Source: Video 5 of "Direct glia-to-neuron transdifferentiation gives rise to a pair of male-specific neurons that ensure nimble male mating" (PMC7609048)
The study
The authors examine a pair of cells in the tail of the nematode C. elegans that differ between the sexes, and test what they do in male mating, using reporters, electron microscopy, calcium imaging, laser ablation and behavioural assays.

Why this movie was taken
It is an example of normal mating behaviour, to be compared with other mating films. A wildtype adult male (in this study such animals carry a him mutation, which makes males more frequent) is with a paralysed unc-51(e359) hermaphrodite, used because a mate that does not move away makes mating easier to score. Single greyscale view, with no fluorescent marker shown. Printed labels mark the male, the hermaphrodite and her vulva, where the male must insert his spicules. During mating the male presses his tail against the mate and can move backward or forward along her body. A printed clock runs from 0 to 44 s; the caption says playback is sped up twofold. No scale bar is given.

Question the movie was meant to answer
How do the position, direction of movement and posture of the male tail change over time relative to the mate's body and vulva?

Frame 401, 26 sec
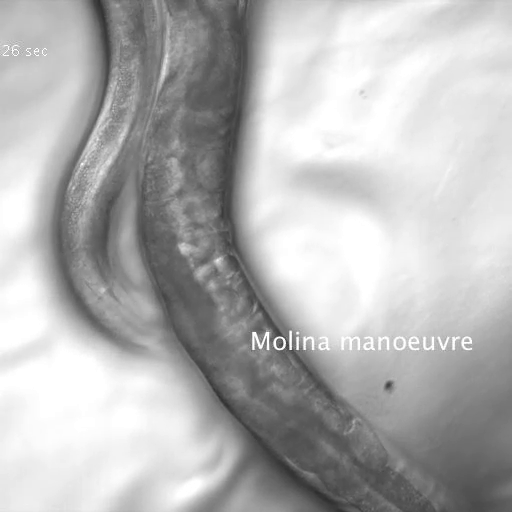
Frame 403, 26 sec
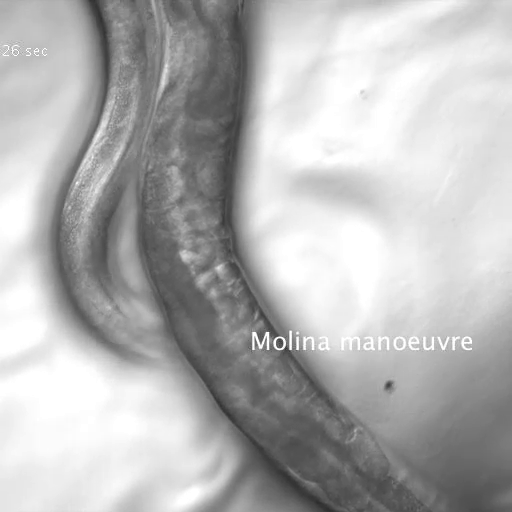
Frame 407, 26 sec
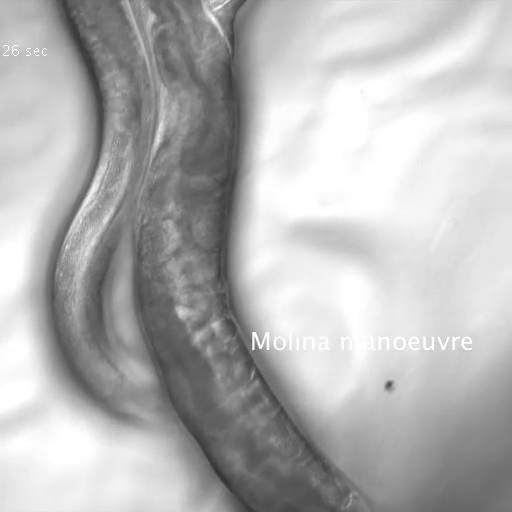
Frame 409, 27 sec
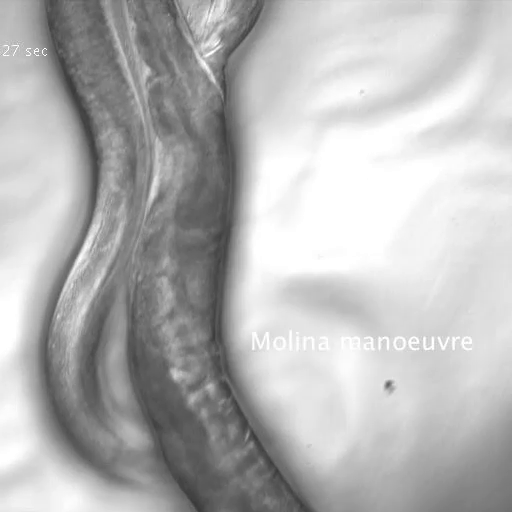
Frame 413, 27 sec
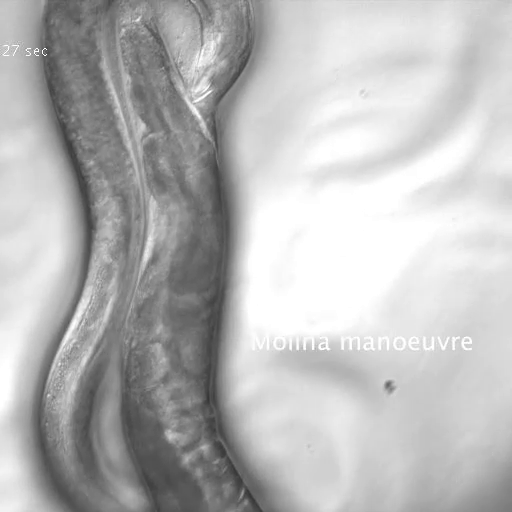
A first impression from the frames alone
Male leaves the vulva in a sustained forward run, then backs tail-first to the same site without circling her. Seen: after holding at the vulva, the male drives his whole body forward from about 22-23 s. He stops near the hermaphrodite's tapered end at about 29 s, reverses from about 30 s, and his tail stops at the vulva by about 33 s. The film labels this the Molina manoeuvre, but the background does not explain it. It is much longer than the earlier backward-first slips, begins with forward drive, and returns over the same path. A male that had only lost the vulva would be expected to go on scanning or turn at her end. Inference: this is an organised reset between insertion attempts, with a coordinated switch from forward to backward drive, and it may need tail posture or proprioceptive feedback such as the male-specific tail cells could supply.

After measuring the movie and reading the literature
Male worm's forward-and-back move is already published
In this film a male worm leaves his partner's vulva, slides forward to her tapered end, pauses with his tail bent, and backs to the same spot on the same side; this is real in the one event filmed, and it is the very behaviour the source paper discovered, named and tested.

The movement is real in the one event filmed. The male holds his tail at the vulva until about 22.7 s, with backward slips of up to 56 px in the sampled frames. He then drives forward along the mate's vulval side. The camera view shifts about 165 px at frames 403-417, so I measured his tail against a patch of the hermaphrodite's own body. Relative to it the tail goes from 10 px to -332 px, about three body widths, and is back at 12 px by 34 s. The landmark is good to about 3 px by direct matching; the tail marks are by eye. At the far end the tail is sharply bent against her tapered end, creeps forward, is nearly still for about 1.6 s, then backs up on the same side. For about half a second the tail is out of view. I could not tell her head from her tail there.

The first reader's inference, an organised reset with a switch from forward to backward drive and a possible role for the male-specific tail cells, is supported, but by the paper and not by this film. The film shows neither clear failed prodding nor insertion, and says nothing about neurons.

Of the two other mating films, one repeats it clearly. In Video 7 a PHD-ablated male goes forward, stays almost motionless with an arched tail for about 26 s, and then backs to the vulva. Video 6 carries the label, but the mate moves and I could not follow the path. The wildtype pause is far shorter, but this is one male against one, and counting the slow creep brings it to about 3.4 s, near the paper's 3 s limit.

The source paper reports everything of substance. It names the 'Molina manoeuvre', places it after unsuccessful insertion and loss of vulva apposition (32% of vulva losses), describes the forward run, arched tail and backward return by the same route, and cites this movie. Figure 7F already contains the ablation (51 against 47 manoeuvres), silencing and PHD calcium (24 events) tests the reader proposed. Figure 6 gives the wiring and the calcium evidence behind the proprioceptive idea, which the authors call putative. The ablated male's late return means other cues may also trigger reversal (inference); PCA neurons sense sliding direction. Command-neuron imaging during the manoeuvre is the one proposed check I did not find done.

A 2024 study restates the manoeuvre. Verdict: confirmed, correctly interpreted, and already published with this very movie.

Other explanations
(1) Ordinary vulva loss and renewed scanning: about 2%. For: scanning is also backward. Against: he ran forward first, no turn was seen, and he came straight back. (2) Camera or hermaphrodite movement: under 1%. For: the view does shift about 165 px in frames 403-417 and she shifts by a different amount, about 193 px. Against: the run and return persist relative to her own body. (3) Discontinuous scoring, 'stop before returning backward', inside the best explanation: about 10%. For: the tail is within about 42 px of its turning point for about 3.4 s (27.1-30.5 s). Against: nearly still only about 1.6 s; Methods allow up to 3 s in wildtype. (4) Cues other than PHD tail-bend feedback trigger the reversal, for example reaching her end or sensed sliding (PCA neurons): open, about 30% as main trigger. Untested here. In Video 7 the ablated male still returns after about 26 s of near-stillness (frames 157-545), so PHD is not strictly required for return in that 1 event.

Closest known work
Nearest: PMC7609048 (opened; the source): same behaviour, same movie, same ablation and PHD calcium tests; nothing of substance is left as new. PMC10837012 (passages): restates the Molina manoeuvre; no single module in its data matched it. PMC3499252 (passages): males displaced from the vulva and prodding nearby; no forward-run-and-return in the passages read. PMC3618225 (passages): forward-to-backward switching through PVY/PVX and command cells at contact response, a different step. PMC9802279 (passages): PCA senses sliding direction; manoeuvre not named in the passages returned. PMC13013886 (word search): PHD as pheromone sensor; the source appeared only in its references.

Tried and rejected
Measurements against my reading or that failed: one fixed template of the vulval region failed outside a few frames (0.55-0.7); step-by-step tracking replaced it and was then checked by direct matching. Background shift (about 165 px) and hermaphrodite shift (about 193 px) disagree, so plate coordinates were dropped; a fixed dust spot may bias the background value. My earlier claim that the return was faster is weakened: outward speed was about 70 px/s over frames 353-395 but about 95 px/s over 395-409, against about 100-117 px/s on return, all by eye. My earlier count of 2 of 2 movies was too generous: in Video 6 I could not trace the male tail against her body. Spicule protrusion at the turning point: bright rods are visible, but no protrusion or twitching could be claimed. Searches found no later test of the manoeuvre, only a restatement.

